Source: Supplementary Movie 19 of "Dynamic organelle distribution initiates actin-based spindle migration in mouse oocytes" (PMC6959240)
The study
The authors ask how formin-2 (FMN2), a protein that nucleates actin filaments, acts on the meiosis-I spindle of mouse oocytes, using mutant constructs, imaging, a mathematical model and light-controlled protein recruitment.

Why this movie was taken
It is the optogenetic test. The oocyte expresses miLID-EYFP-Sec61β, an endoplasmic reticulum membrane protein carrying a light-sensitive domain, and FMN2-C-mCherry-mSSPB R73Q, the actin-nucleating C-terminal half of FMN2 with the binding partner. Light at 488 nm makes the two bind, and is applied to one side of a centrally placed spindle that has not begun to move. From the labels used, the panels should be: left, EYFP (yellow); middle, mCherry (red); right, transmitted light. The magenta arrows are not explained in the paper. Confocal imaging, stated as one image every 20 s; the clock reads 00:00:00 to 00:56:23 (h:min:s). No scale bar in the frames shown. Matching control movies use mCherry-mSSPB without FMN2-C.

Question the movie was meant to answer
What, if anything, happens to the spindle when the FMN2 fragment is targeted to one side of it?

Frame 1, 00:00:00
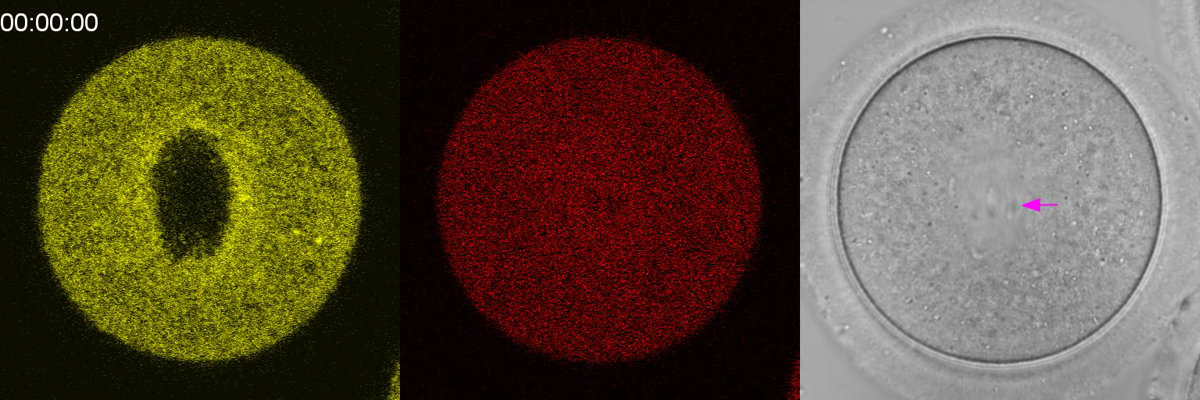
This mouse oocyte is in meiosis I, when its spindle must leave the centre and reach the cortex so that division yields a large egg and a tiny polar body. Other work shows that this journey needs cytoplasmic actin: without FMN2 the cytoplasmic actin network is absent and asymmetric spindle positioning fails [PMC3128265]. How actin delivers the force is less settled, since filaments could push from behind or link to myosin that pulls from ahead. The experiment makes FMN2 position the variable: 488 nm light should tether actin-nucleating FMN2-C to ER membrane on one side of the spindle, testing whether a local excess of nucleator moves it, and which way.

At present the spindle is assembled and close to the cell centre. Sec61β shows ER filling the cytoplasm but excluded from the elongated spindle, with denser membrane around it, most clearly along the flanks, so the tether lies right beside the spindle on all sides. FMN2-C shows no ER-like pattern; it is spread through the whole cell and even slightly stronger inside the ER-free spindle, by under a tenth, as expected of a mostly unbound, soluble pool. It is shut out only of small bodies across the spindle's middle, which match faint dark bodies in transmitted light near the arrow tip and are probably the chromosomes. The cell outline is round, with no polar body visible in this plane.

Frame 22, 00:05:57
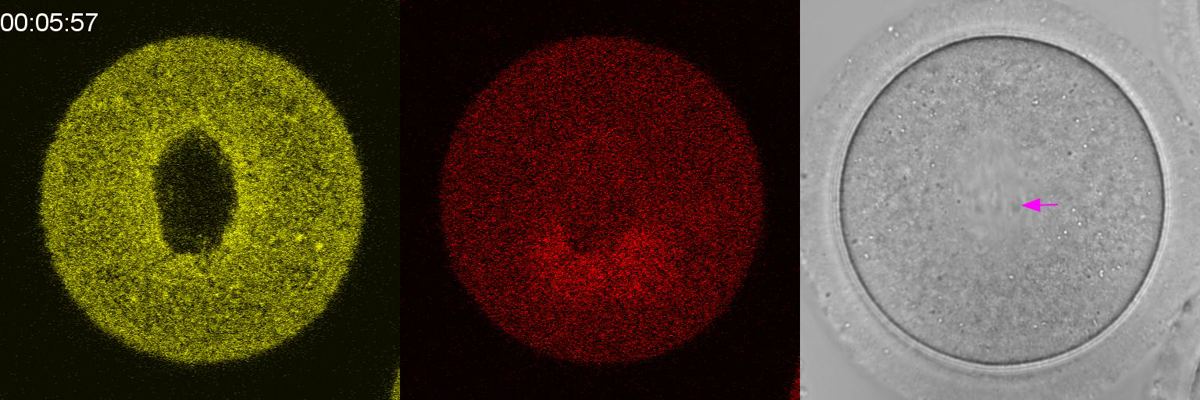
The oocyte now has a one-sided FMN2 supply, and the spindle has barely responded. FMN2-C is still unrecruited at about 2:33, then appears around one spindle pole at 2:50; roughly three quarters of its rise there is complete within a minute, already as a broad cup, with a notch where the spindle tip excludes ER. Sec61β shows no matching build-up there, so FMN2-C is being captured by existing membrane rather than carried in with extra ER. Because the target is a pole, any push or pull would act largely along the spindle's long axis.

The abrupt start fits a light-induced bond that forms within seconds; the slower last quarter probably reflects further FMN2-C diffusing in and being trapped. FMN2-C falls by about a fifth in the rest of the cytoplasm over the same few minutes and then levels off, so the soluble pool is mainly being drained into the lit zone, with bleaching a smaller part. The spindle stays central: the targeted pole and perhaps the chromosomes have shifted only 1–2% of the cell diameter from their starting positions, and part of the pole's shift came before recruitment. Actin is unlabelled, so extra filaments are only inferred; building a network strong enough to move a spindle may take longer than recruitment.

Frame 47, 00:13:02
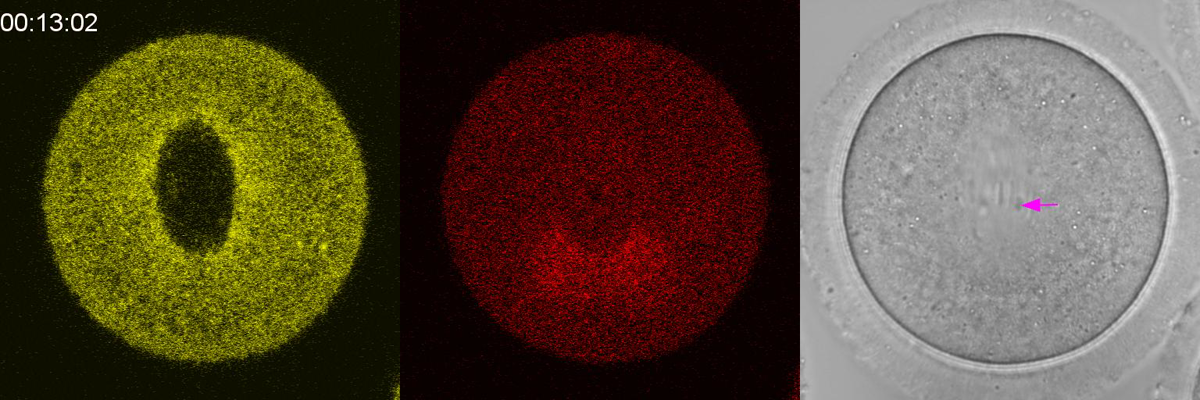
The oocyte now holds a steady, one-sided FMN2 source, but the spindle has not clearly travelled. FMN2-C strengthens only slightly, into a sharper cup around the targeted pole, and stays confined there for seven minutes, though Sec61β shows ER all around the spindle. Repeated light must therefore be re-trapping FMN2-C faster than released molecules, or tethered ones moving within the membrane, can spread.

The spindle's far pole sits about 2% of the cell diameter farther from the FMN2-C cup than before, with most of that change between about 9:30 and 12:00, while the targeted pole has hardly moved; the ER-free zone has become a longer, smoother ellipse. That fits slight elongation or a small tilt in the optical section better than movement of the whole spindle. The chromosomes have edged the same way by about 1–2%, so they now lie marginally beyond the arrow tip. This is a small shift of the row within a spindle whose rear has stayed put, too little to call travel.

If new actin is accumulating, which this movie cannot show, its force has probably not yet overcome the drag of the surrounding cytoplasm and ER.

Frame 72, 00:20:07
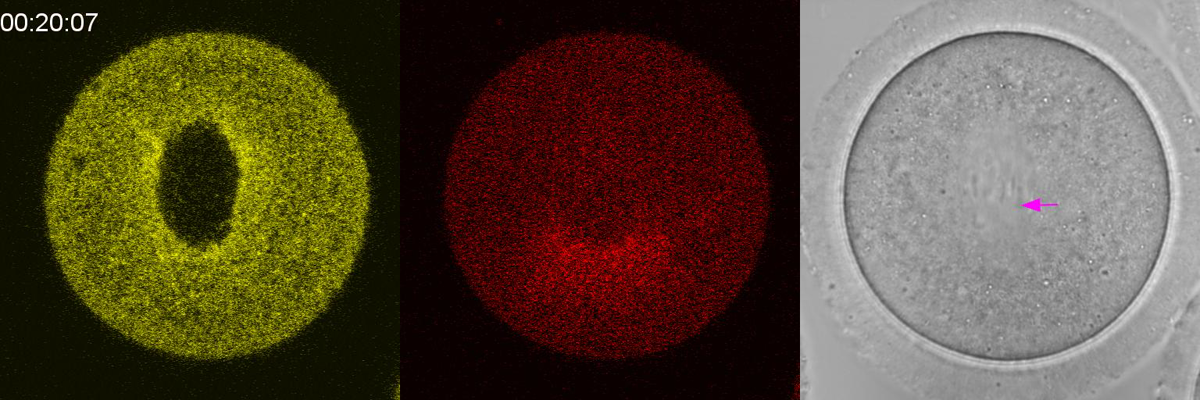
The spindle still has not made a clear journey, even with FMN2-C held at one pole for about 17 minutes. The targeted pole sits only about 1% of the cell diameter farther from the recruitment side than at 13:02, not much beyond its wobble, and the chromosomes have gone about 1% the same way. The far pole has not advanced toward its cortex, so the ER-free zone has become slightly shorter and blunter. The earlier elongation therefore did not last, and slight tilting or reshaping of the spindle in the optical section is more likely.

FMN2-C keeps the same lateral extent, but the notch in its cup has become shallower. The notch is the imprint of the ER-free pole, so it fills as the pole backs out and ER, with tethered nucleator, closes in behind it. Sec61β agrees: the membrane just behind that pole has risen from about 19% to 30% denser than distant ER and now slightly exceeds the rim at the far pole. This could be membrane gathering or pressing behind the spindle, although the flanks are denser still. The signs hint at a push from the FMN2-C side, but do not yet separate pushing from drift.

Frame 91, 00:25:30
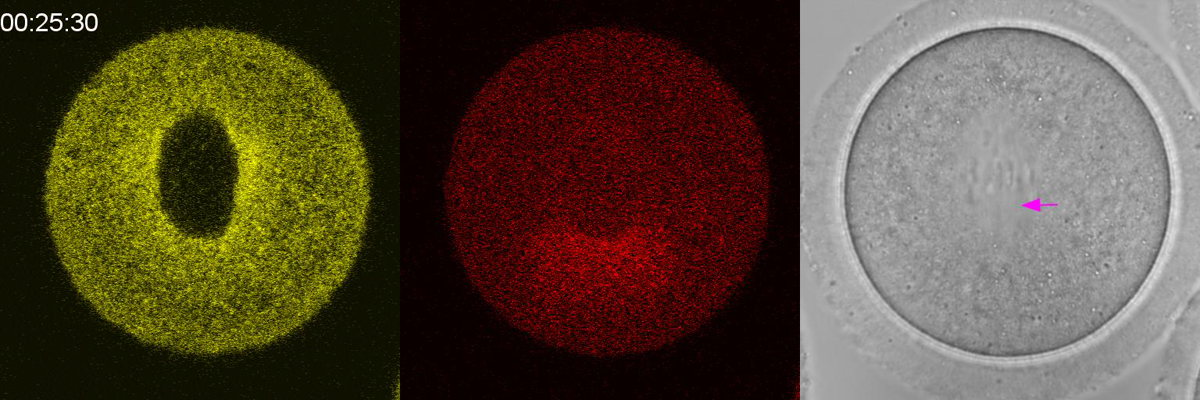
The spindle may now be starting to move as a unit, away from the FMN2-C side. Until about 23 min its poles only wobble, but from about 24 min both have shifted the same way and the chromosomes have gone with them, now a row clearly beyond the arrow tip. Unlike the earlier reshaping, the ER-free zone keeps its length. The whole oocyte also drifts in that direction, accounting for roughly half the shift, so the net advance is only about 1–2% of the cell diameter, and the fixed arrow exaggerates it.

FMN2-C remains behind the trailing pole, with its notch shallower again as the pole withdraws, so the direction favours pushing from the nucleator-rich side over pulling toward it. Sec61β is also denser behind that pole, about 35% above distant ER compared with about 25% at the leading pole. That asymmetry fits ER collecting behind a moving spindle, whether pushed by actin or simply flowing in to fill the space. The flanks have thickened even more, so general gathering of ER around the spindle is part of the change. Actin growth or ER motion could supply the force, but neither can be separated here.

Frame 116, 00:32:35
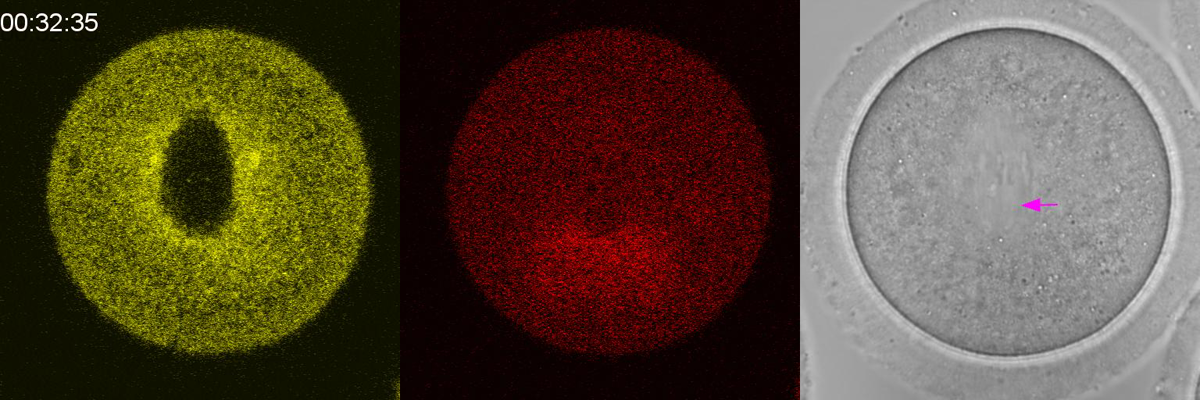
The spindle creeps onward rather than setting off on a run. Once whole-oocyte drift is discounted, its trailing pole holds nearly still until about 31 min, then draws about 1% of the cell diameter farther from the FMN2-C side. The chromosomes advance by roughly 1–3% over the interval, mostly after about 28 min. The leading end does not gain: it slips back about 1% by 29 min and stays there. The rear and the chromosomes are therefore moving while the front is not, and the ER-free zone is shorter and narrower, tapering toward the leading pole. The spindle may be reshaping or tilting slightly as well as travelling.

FMN2-C stays behind the trailing pole, which now barely notches its inner edge: the pole has withdrawn almost to the boundary of the nucleator-rich zone. Sec61β is densest along the flanks, but the membrane behind the trailing pole remains denser than that ahead of the leading one. Such a modest rear bias is compatible with membrane pressing from behind, or with ER filling in after the spindle. A weak push through actin-rich cytoplasm remains plausible, but its actin is unseen.

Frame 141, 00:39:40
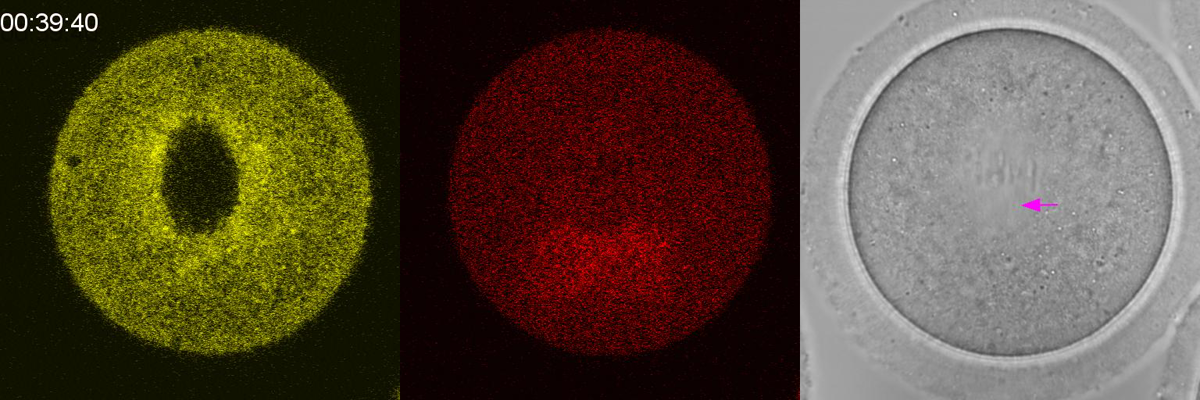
The spindle makes a little more ground and then stalls. Its trailing pole and chromosome row move about 1–2% of the cell diameter farther from the FMN2-C side by about 36 min, then hold nearly the same positions. Between about 37 and 39 min the leading end of the ER-free zone withdraws by about 3% and becomes blunt, leaving the zone shorter. With the other pole still, this is probably tilt out of the optical section or slight spindle reshaping, not backward travel. The chromosomes are still gathered across the spindle and have not separated, so anaphase shortening or elongation is not involved.

FMN2-C remains a band whose inner edge borders the trailing pole, now with almost no notch, so the pole stands at the limit of the illuminated zone. Sec61β behind that pole has thinned a little and no longer exceeds the rim at the blunted leading end, apart from a faint streak, so the earlier rear bias is not sustained. A lasting nucleator asymmetry is therefore not producing steady motion. Any push, if present, may be intermittent or nearly balanced by cytoplasmic resistance; the unseen actin leaves this open.

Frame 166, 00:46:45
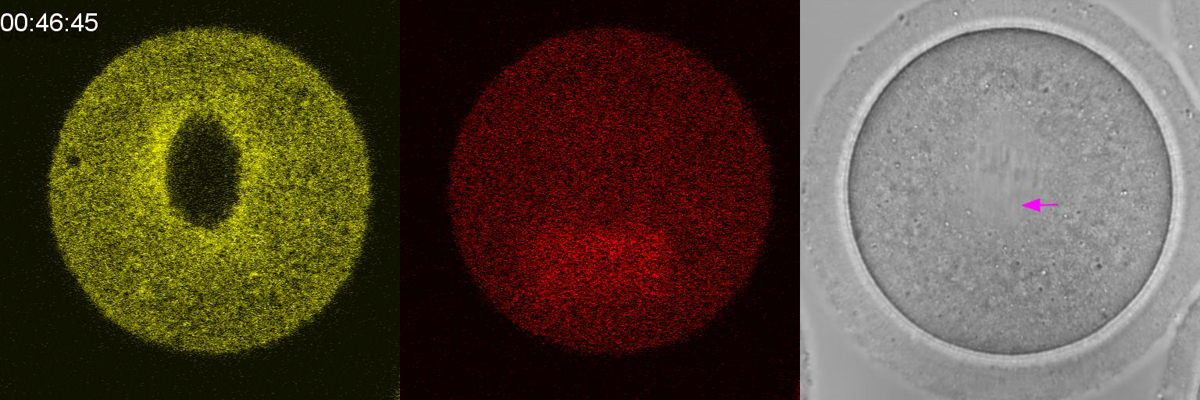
The spindle edges farther from the FMN2-C side, so the stall at 39:40 now looks like a pause in a slow, halting creep. The trailing pole advances by about 1–2% of the cell diameter, mostly before about 43 min, then roughly holds. The chromosome row gains 2–3%, continuing until about 46 min. The leading end also recovers by 1–2%, though it wobbles almost as much. The oocyte outline barely shifts, so whole-cell drift does not explain these gains. The leading pole remains well short of the cortex, and the chromosomes are still grouped across the spindle with no sign of anaphase.

FMN2-C stays where it was while the trailing pole backs out to its soft inner edge, as expected if the illuminated region is fixed. If FMN2-dependent actin pushes here, the spindle may be leaving its strongest zone, which could help explain why each gain fades. Sec61β is as dense ahead of the spindle as behind it, so it shows no consistent rear build-up. The direction continues to favour pushing, but the steps are small and actin remains unseen.

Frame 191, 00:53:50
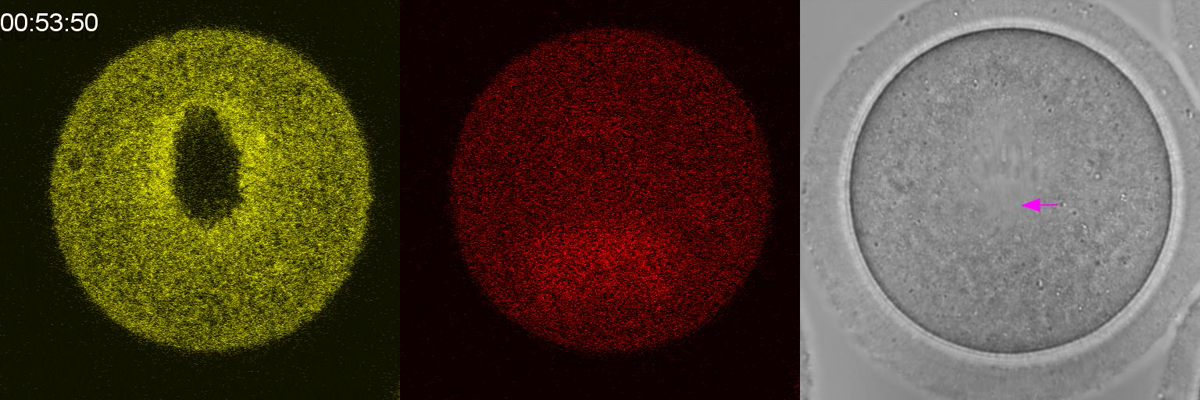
The spindle gains about 2% of the cell diameter, with its two ends moving at different times. Its leading end reaches farther from the FMN2-C side between about 47 and 50 min and then holds, while the trailing pole only wobbles until about 52 min, so the ER-free zone is briefly longer. The trailing pole then draws in within about two minutes, and by 53:50 the zone is no longer than at 46:45, though narrower and more uneven. A front-then-rear shift of this kind could be stepwise travel, but reshaping or tilt in the optical section may contribute. The chromosomes advance by no more than 1–2% and show no clear separation into two sets, giving no evidence of anaphase elongation.

The creep has nevertheless added up: the ER-free zone's midpoint now lies roughly 6–7% of the cell diameter beyond the oocyte centre, on the side opposite FMN2-C. That offset does not depend on whole-cell drift and favours pushing from the nucleator-rich side. FMN2-C remains a soft-edged band behind the trailing pole, which now sits just outside it. Any actin push may therefore be weakening there, but without visible actin, or the matched control, the cause remains inferred.

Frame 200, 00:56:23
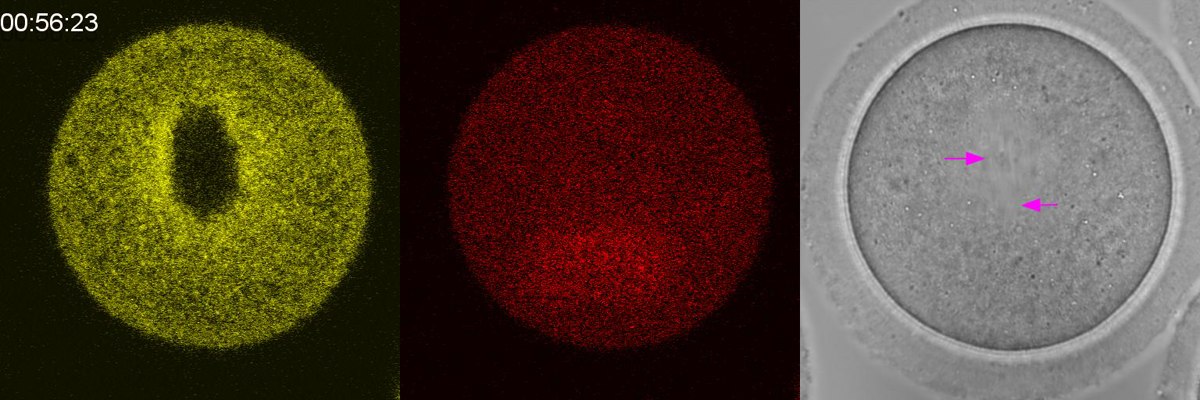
The spindle ends the recording displaced, but makes no measurable further advance in these last minutes. Relative to the oocyte, its trailing pole holds its position while the leading end slips back by about 1% of the cell diameter, within the earlier wobble. The whole oocyte shifts by about 1% in the direction of travel, which would look like progress if left uncorrected.

The second arrow now marks the chromosome row. It lies roughly 14% of the cell diameter from the first, but whole-oocyte drift inflates that: the chromosomes sit about 9–12% beyond the cell centre, opposite FMN2-C. They remain grouped, and the leading pole is still about a quarter of a diameter from cortex, so neither anaphase nor full migration is reached.

FMN2-C still forms a band just behind the trailing pole. The movie therefore supports movement away from the nucleator, consistent with pushing by new actin rather than pulling toward it. Unseen actin, one oocyte and the control shown elsewhere leave the mechanism inferred.

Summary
The mouse oocyte must move its meiosis-I spindle off-centre to divide unequally, and other work shows that this needs FMN2-nucleated actin [PMC3128265]. Here, light tethers FMN2-C to ER membrane near one spindle pole. FMN2-C is soluble throughout the cell at 00:00:00, jumps onto ER in the lit zone at about 00:02:50, most of the rise taking under a minute, and stays there to the end while the rest of the cytoplasm loses about a fifth. The zone does not widen or move; the cup seen at 00:13:02 becomes a band because the spindle pole that notches it withdraws. ER does not accumulate across the zone, so existing membrane captures the nucleator.

The spindle mostly wobbles and reshapes for about 20 minutes, its chromosomes edging 2–5% of the cell diameter from the FMN2-C side, then creeps away in halting steps, through 00:32:35 and 00:46:45. By 00:56:23 its chromosomes lie about 9–12% beyond the oocyte centre and the ER-free zone's midpoint about 6–7%, a net gain near 5% from a start about 1% off-centre that way. The chromosomes stay grouped and the leading pole remains far from the cortex: no anaphase, no completed migration.

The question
The movie answers this partly. When FMN2-C is held at one pole, the spindle moves away from it. The clearest evidence is 00:00:00 against 00:56:23, with 00:13:02 showing recruitment before appreciable travel and 00:32:35 and 00:46:45 showing intermediate positions. The two arrows, about 14% of a diameter apart, include nearly 4% of whole-oocyte drift; corrected, the arrows give 10–11% and the chromosome row itself roughly 12–13%. If the oocyte is about 75 µm across, an assumption, that is near 0.17 µm/min, similar to the 0.20 ± 0.06 µm/min of normal migration [PMC3128265]. The direction favours pushing from the nucleator-rich side over pulling toward it. Actin is unlabelled, and this is one oocyte with no control in view. Companion movies, whose constructs the frames do not name, show a slow shift toward the lit side in one oocyte (Movie 20), a late shift away in another (Movie 21), and in a third (Movie 22) a shift away that reverses when the lit zone is switched to the opposite side. Spontaneous migration can thus not be excluded from this movie alone; the reversal argues that position of the lit zone can matter.

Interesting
The trailing pole advances about 8–9% of the diameter after drift correction, the leading pole only about 2–3%, so the ER-free zone shortens by roughly 15%. The spindle could be compressed from behind, or merely tilted out of the section. Confidence is moderate for the shortening, low for compression; three-dimensional imaging of labelled microtubules and poles would decide.

The spindle backs out to the soft edge of the FMN2-C band by about 40–47 min, while the band stays put. Any push may therefore weaken with distance, limiting travel. Confidence is low, because the chromosomes do not clearly slow before the end. Stepping the illuminated region forward with the trailing pole should sustain movement if this is right.

Sec61β becomes denser around the spindle, most along the flanks. Behind the trailing pole it rises from about 11% to 35% above distant ER by 00:25:30, exceeding the leading rim until about 00:36, after which that bias mostly fades. ER may be pushed or flow in behind the spindle, and may also gather on it as meiosis proceeds, as described in mouse oocytes [PMC3637269]. Confidence is moderate for the density change, low for its cause. Unilluminated and mSSPB-only oocytes would show whether it needs FMN2-C; tracking ER and actin together would test flow.

